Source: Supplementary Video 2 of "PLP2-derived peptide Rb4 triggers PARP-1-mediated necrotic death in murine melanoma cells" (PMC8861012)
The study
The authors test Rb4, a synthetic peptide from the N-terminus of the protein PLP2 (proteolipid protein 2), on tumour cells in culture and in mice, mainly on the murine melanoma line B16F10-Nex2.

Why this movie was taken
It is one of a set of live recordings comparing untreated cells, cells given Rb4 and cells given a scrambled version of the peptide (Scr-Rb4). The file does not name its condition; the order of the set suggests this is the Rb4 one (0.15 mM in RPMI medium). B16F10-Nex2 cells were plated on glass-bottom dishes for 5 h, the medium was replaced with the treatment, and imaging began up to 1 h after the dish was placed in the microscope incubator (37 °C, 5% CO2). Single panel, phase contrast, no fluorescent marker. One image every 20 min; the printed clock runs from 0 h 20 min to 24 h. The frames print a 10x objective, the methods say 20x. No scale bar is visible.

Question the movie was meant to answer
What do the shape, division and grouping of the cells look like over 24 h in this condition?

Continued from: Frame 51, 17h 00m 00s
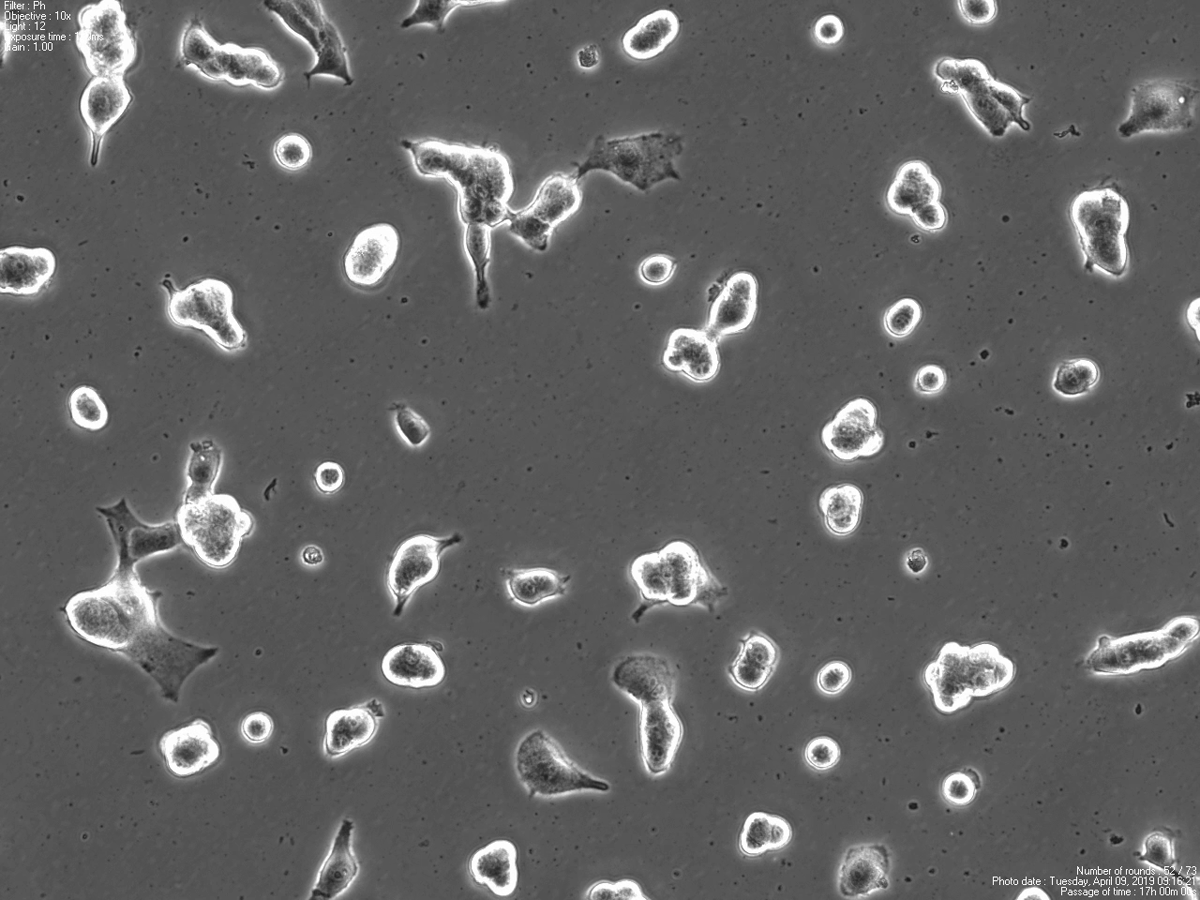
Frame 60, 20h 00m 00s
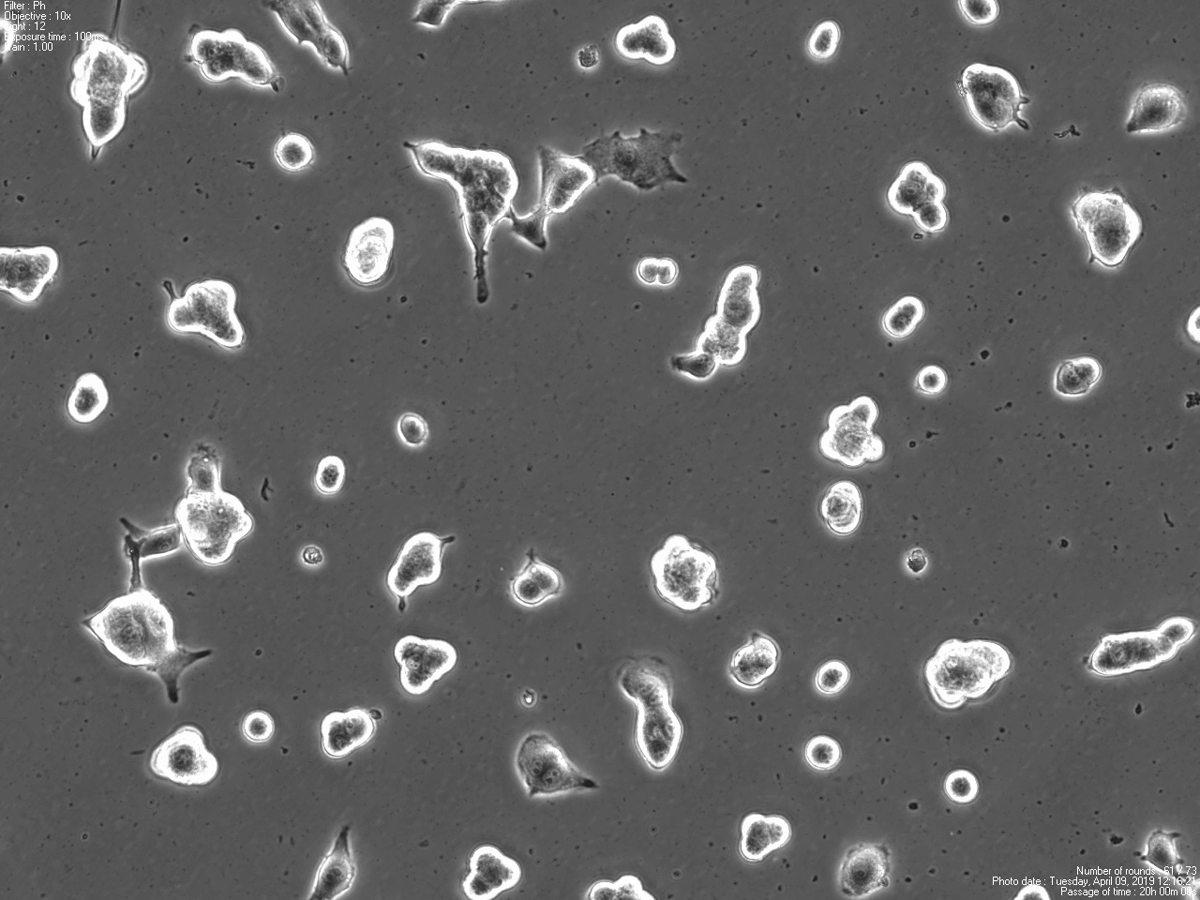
Contractility keeps winning over substrate adhesion in most of these melanoma cells, but slowly and without pulling groups apart. The large left-edge cell steadily withdraws its lamella to a short, forked remnant while its bridge to the neighbouring cluster thins yet holds, so contacts and a few anchored tips probably resist the tension. A dividing line now crosses its body, which again suggests two cells or a binucleate one. The central cluster is a lobed ball by 18h, with only a shrinking trace of lamella that is gone by 20h.

In the chain to its upper right, the neck closes by about 18h and the bodies press into one column, while the lower one extends a flat foot. Nearer the upper group, a cell spreads into a concave, armed shape.

The flat teardrop cell that furrowed at 15h now shows two nuclei in one cytoplasm, clear from 18h, so its furrow did regress and left it binucleate. Rounded cells keep furrowing too: an oval becomes three-lobed by 18h 20min, a small sphere near the upper edge pinches at 18h 40min, and another above the column is furrowed at 20h. The upper one is soon a smooth oval, and a left-side cell that looks split at 19h 40min is a single oval by 20h. These may be further regressions or daughters tightly pressed together, so lobes alone cannot be counted as completed divisions.

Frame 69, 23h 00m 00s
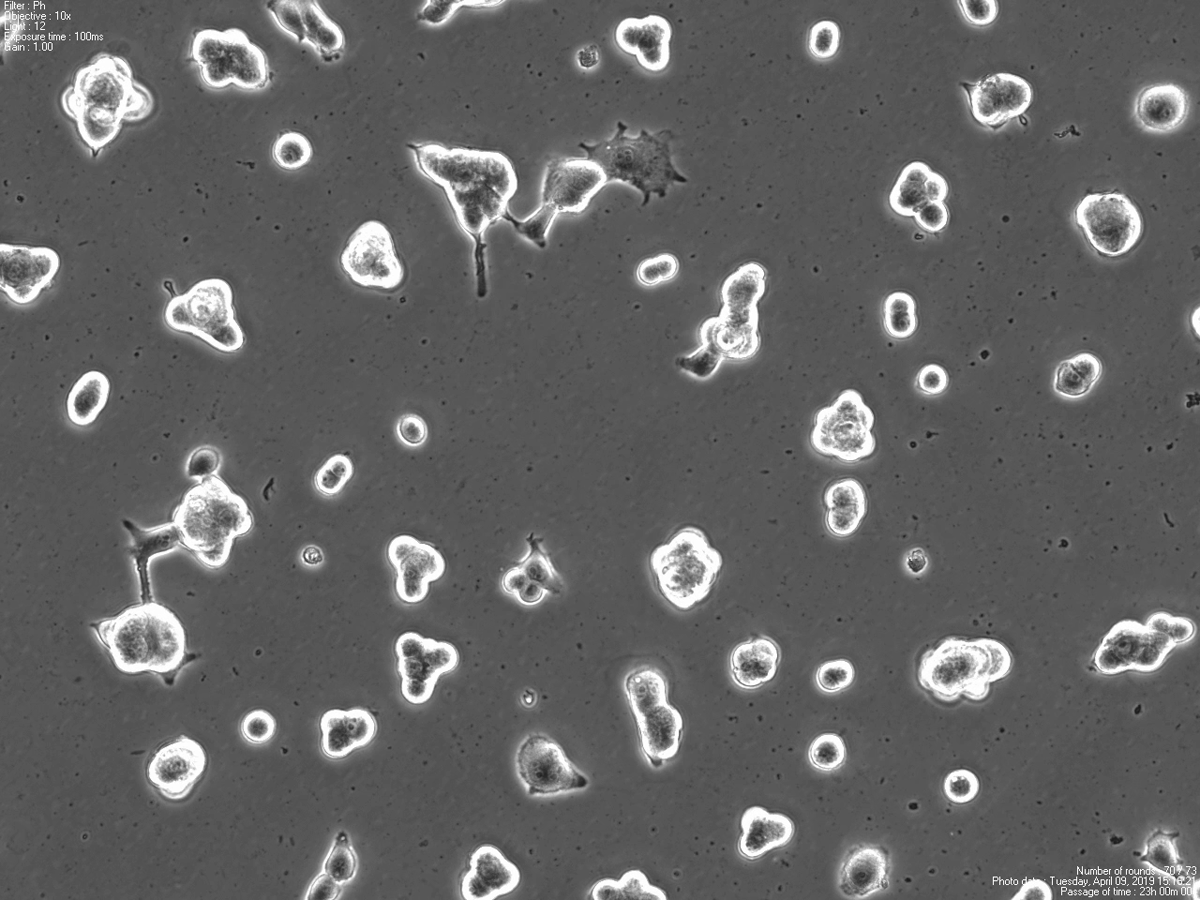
Contractility continues to strip the melanoma cells of their last footholds, while cell-cell contacts mostly hold. The large left-edge cell shortens its forked remnant to a stub and domes up, yet its bridge to the neighbouring cluster persists. That cluster's flat upper extension draws into a small bulb on a neck by about 22h 20min. A two-tailed cell to the right loses both anchors and is three-lobed by 21h 40min, so its lobes probably reflect shape change or packed cells more than a fresh division.

Division goes on inside these compact bodies. The upper body of the column loses its visible nucleus by 22h and is cut in two at 22h 20min, and one cell of the pair left of the central cluster divides at 23h, making three in contact. A spindle cell at the bottom edge divides at 22h 40min while still gripping the dish at its tip, so a rounded shape is not required. None of these daughters move apart.

The cell near the right edge whose furrow vanished at 16h 40min rounds into a smooth sphere between 22h 20min and 23h. Nuclei, apparently two, stay visible inside it, so it is probably a binucleate cell letting go of the dish, not one entering mitosis.

Spreading survives in a few cells, notably the flat, spiky one beside the upper group. Most others now sit as compact bodies, several of them two-lobed ovals.

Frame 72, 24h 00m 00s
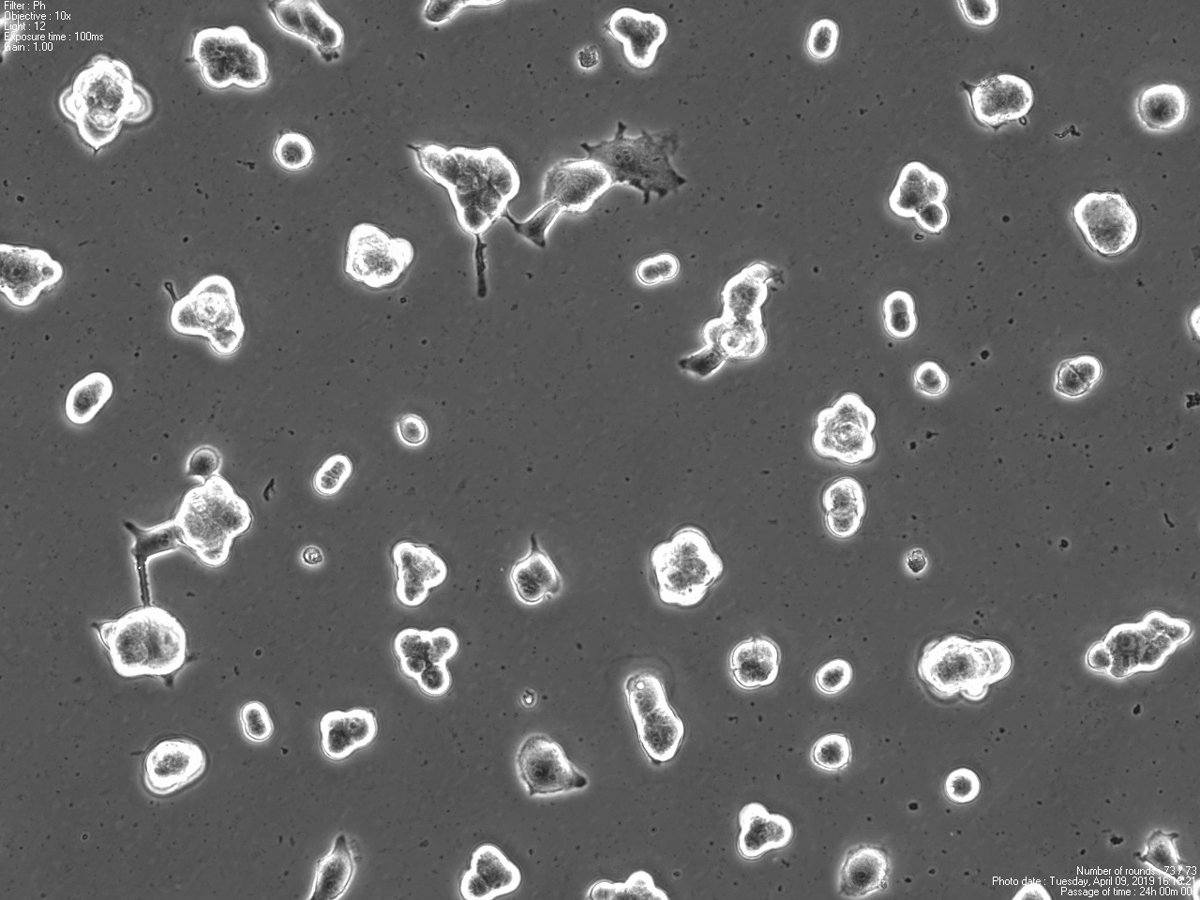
At least one melanoma cell still divides at the end of the day, and its products stay rounded. Beside the left-edge cell, a small sphere pinches into two lobes by 23h 20min, then shortens into an oval crossed by a transverse boundary at 24h. Cytokinesis, with daughters pressed together instead of gripping the dish, fits this best; furrow regression is possible without a nuclear marker. It supports reading some of the persistent two-lobed ovals as unspread daughter pairs. The spindle cell at the bottom edge, divided at 22h 40min, closes its cleft again: by 23h 40min its two halves lie under one outline.

Elsewhere contractility keeps removing footholds. The three cells left of the central cluster draw into a compact body with one tail by 23h 40min, and the group at the right edge loses its pointed tail by 24h. The bridge to the left-edge cell still holds, and the spiky cell stays flat. The sphere near the right edge remains undivided, as expected if it simply detached.

The culture ends as mostly compact cells and clusters covering about 18% of the dish, against 28% at the start. The two companion recordings end close to confluent, with spread, elongated cells, so this culture can still divide but has largely lost respreading and movement. That contrast fits a specific effect of Rb4 if the order of the set gives the condition.

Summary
B16F10-Nex2 melanoma cells keep their shape by balancing integrin grip and actin-driven spreading against actomyosin tension. At 20 min most are flat, angular and alone or in small groups. By 3h 20min they crawl and link up, and at least four divisions (1h to 2h 20min) give daughters that flatten within about 40 min. Chains are most extensive near 6h 20min, while some cells already round up. From about 7h the central network breaks, and groups contract into thick masses. This is partly reversible: around 12h 40min to 14h 20min the central cluster respreads into a star, but it is a lobed ball by 18h. Thereafter footholds shrink while most cell-cell contacts hold. Division continues to 23h 20min, but daughters now stay pressed together, and in two flat cells the furrow opens and then vanishes (15h and 16h 20min), leaving one cell with two nuclei. By 24h most cells are compact bodies or lobed clusters on bare dish. Weakened adhesion, raised contractility or both would explain this; phase contrast cannot separate them. In other cells a partial loss of adhesion is enough to trigger actomyosin-driven rounding (PMC10165398).

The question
The movie answers it for shape and grouping. Flat, angular cells (20 min) become mostly rounded and compact (14h 20min to 24h), with a few spread exceptions, and the covered area falls from about 28% to 18%. Open chains (6h 20min) contract into tight, lobed clusters that rarely gain new members from outside; the number of separate bodies barely changes (61 to 57), so later growth is within clusters. Division is slowed in outcome more than abolished: more than twenty furrows are visible through the day, with respreading up to about 6h and mostly without it after 9h. No reliable rate follows, because lobes and regressed furrows cannot be counted as daughters. I saw no clear lysis. In the two companion recordings cells stay elongated and motile, daughters respread and the dish ends nearly confluent (about 96% and 82% covered). If the order of the set gives the conditions (untreated, Rb4, scrambled), rounding, immobility and failed respreading are specific to Rb4. The files do not name their conditions, and these are single fields filmed on different days at different densities.

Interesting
1. Cytokinesis can fail late. The flat teardrop cell below the central cluster furrows at 15h, is whole by 16h 40min and shows two nuclei from 18h to 24h; a cell near the right edge does the same at 16h 20min. Integrin adhesion is normally required for abscission, and failure can give binucleate cells (PMC6702736), so weak grip is a candidate cause. Sure of the first case, fairly sure of the second. Test with H2B and membrane reporters, anillin and midbody markers, and plating on stronger adhesive coating.

2. Small round bodies gain lobes almost in place, including the sphere near the left-edge cell (single at 20h, two-lobed at 23h 20min). Division may be uncoupled from respreading, so clusters grow as clones of daughters that stay together. Moderately sure. Test by tracking nuclei and with EdU.

3. Many rounded cells hold their positions for hours (compare 14h 20min, 20h and 24h), yet some divide and some earlier ones respread, so they are not simply dead. They may keep residual adhesions but lack protrusion. Sure of the immobility, less of the cause. Test with paxillin and F-actin imaging, a viability dye, peptide washout, and blebbistatin to see whether lowering tension restores spreading.

